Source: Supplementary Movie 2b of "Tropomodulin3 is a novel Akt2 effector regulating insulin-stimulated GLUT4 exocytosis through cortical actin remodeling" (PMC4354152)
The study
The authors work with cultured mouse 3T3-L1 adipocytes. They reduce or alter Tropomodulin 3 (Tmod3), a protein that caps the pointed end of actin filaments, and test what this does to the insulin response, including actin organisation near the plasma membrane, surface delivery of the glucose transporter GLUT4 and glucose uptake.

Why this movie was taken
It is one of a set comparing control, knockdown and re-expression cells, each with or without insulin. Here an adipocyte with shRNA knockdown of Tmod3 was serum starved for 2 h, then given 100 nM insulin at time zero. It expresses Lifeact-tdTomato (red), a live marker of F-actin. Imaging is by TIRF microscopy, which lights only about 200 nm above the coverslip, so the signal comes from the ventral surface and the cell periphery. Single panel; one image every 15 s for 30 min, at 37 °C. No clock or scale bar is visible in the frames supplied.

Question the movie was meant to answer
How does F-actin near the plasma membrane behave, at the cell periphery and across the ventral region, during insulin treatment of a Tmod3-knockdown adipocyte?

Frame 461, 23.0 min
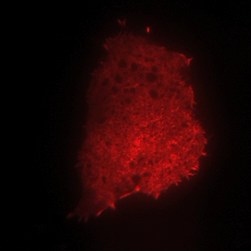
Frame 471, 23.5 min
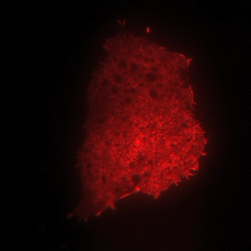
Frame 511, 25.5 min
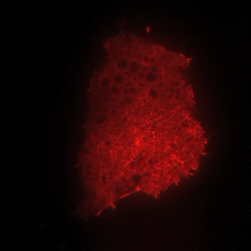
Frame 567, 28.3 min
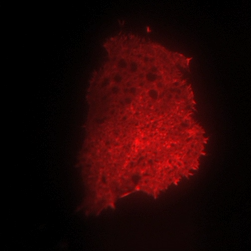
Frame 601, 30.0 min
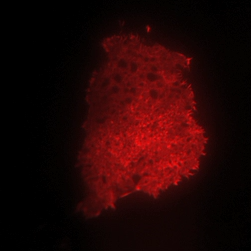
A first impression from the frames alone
A long-lived F-actin focus with a beaded row attached appears late and outlives ordinary puncta severalfold. Seen: from about 22 min F-actin gathers into a compact focus near the cell centre. It is still recognisable in every later sampled image until about 29 min and is dispersed by 30.0 min. A beaded oblique row runs from below it toward the lower left, faintly visible from 23-24 min and traceable in most images to about 29 min. This corrects my summary, which said linear arrays lasted two minutes or less. The puncta pattern otherwise renews with a half-time of about a minute, and the focus survives several whole-cell brightness swings. Inference: the cortex may hold a contractile or bundled actin node with its own maintenance, perhaps myosin-gathered filaments, a podosome-like contact, or actin organised over a static organelle. Less controlled pointed ends after Tmod3 loss could favour such nodes, but one cell cannot show that.

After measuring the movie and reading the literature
Late actin spot is an old spot brightening
A bright actin spot that seems to appear late under one fat cell is real, but a bright spot already stood at the same place from the first minute, and spots lasting over seven minutes occur in all five other cells examined, including untreated ones.

What cannot be tested comes first: there is one actin channel and one cell per condition, so neither the cause of this focus nor a role for Tmod3 can be settled.

The late brightening is real. In this one cell a spot rises from 12% above its surround at 20-22 min to 40-43% at 24-28 min and is tracked unbroken from 22.2 min to the end. Randomly displaced images yield no track over 7 min, so linking by chance does not explain it. It is the cell's largest interior step up.

It is not a new place. A bright spot about one pixel away is tracked from the first image to 18 min and ranks fifth among bright sites in the first 7 min. Continuity is imperfect: a coarser scale splits that track in two, and at 18-22 min the site drops to 1.7 SD while neighbouring peaks are brighter. So it recurs rather than persists. Nor is it gone at 30 min; its excess is still 34-41%.

The row is weaker than reported. Allowing for choice of position, its late p is 0.023 and its early p about 0.09. Its contrast is already half the late value in the first minutes, but pre-existence is only suggested.

The lifetime is not special. Twenty-seven tracks of 647 in this cell exceed 7 min, the focus ranking 21st; all five other movies have such tracks. Steps as large as this one occur in four of five, none in the Akt2 knockdown cell.

Is recurrence general? Over six cells, 57 of 111 step sites stood on an earlier bright peak, against about 17 expected. That is uneven: 25 of 32 in knockdown mock, 9 of 15 here, only 5 of 20 in control insulin and 2 of 10 in Akt2 knockdown. Late-early matching survives away from dark holes in all six (8-14 of 30 against about 3), and the focus itself is 7 pixels from a hole, so hole edges are not the whole reason. About half of step sites had no earlier peak.

My reading, at about 0.75, is re-brightening of a resident site. Closer membrane contact, organelles and true local actin assembly remain open; a contractile or podosome-like node has no positive evidence.

The paper measures only averaged peripheral and ventral intensity; Fig. 5b and Supplementary Figs 2, 4 and 5 do not report foci or recurrence. Cortical actin clusters are known, nearest in NRK cells. What remains is a modest description, and a warning that sparse stills make a recurring site look new.

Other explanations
1. New self-maintaining contractile or bundled node. For: compact, about 8 min, 30-40% above surround; site near background at 18-22 min. Against: bright spot there earlier; no radial arms or inward flow noticed (flow not measured); similar spots in 5 of 5 cells. Needs a myosin channel; cannot be run. About 0.12.
2. Podosome-like contact. For: size. Against: no core and ring resolved; no adhesion marker. About 0.04.
3. Closer membrane contact in the TIRF field. For: surround also brightens, 117 to 167 grey levels. Against: the local ratio rises too, over a few pixels. Untestable with one channel; it could itself be what makes a resident site.
4. Effect of Tmod3 loss. Against: control mock 26 against 24 long tracks per 10^4 px; knockdown mock does have the most long tracks and steps, so one cell each cannot exclude it. About 0.04.
5. Chance re-occupation of the early site by an unrelated spot. For: gap at 18-22 min; random late-early matching is about 5% per site (1.5 of 30). About 0.05. Repeats, saturation and a fixed camera spot are excluded.

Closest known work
Nearest: PMC5708734 (opened in part): Lifeact cortical actin clusters or nodes near the plasma membrane in NRK cells, Arp2/3-dependent, without myosin II. Same: small bright cortical clusters. Differs: super-resolution, smaller and moving clusters, no insulin or adipocytes; no 30-min site recurrence in the passages read. 
PMC5316839 (opened in part): actin stars and asters with central foci at the HeLa basal plane. Differs: arms resolved. 
PMC7877910 (opened in part): myosin pulses gather ventral cortical actin in U2OS cells into stress fibres. Differs: myosin imaged, fibres form. 
PMC3206032 (abstract only): ventral F-actin waves; these move. 
PMC4354152 (source, opened): region means only. 
Left as new: only the description of bright ventral sites recurring in place over 30 min in 3T3-L1 adipocytes, cause unknown.

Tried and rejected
Removed repeated or blended frames; corrected drift; excluded saturation, a camera spot at the same pixel, and chance linking. The uncorrected row test (p 0.002) was replaced by one allowing for offset choice (p 0.023). My earlier statement that comparable steps are more numerous in four of five movies used a lower cut (0.2); at the focus's own size only three of five exceed the main movie, one equals it and one has none. Hole edges as the full cause of recurrence: rejected. Knockdown-specific excess over control mock in the main cell: not found.

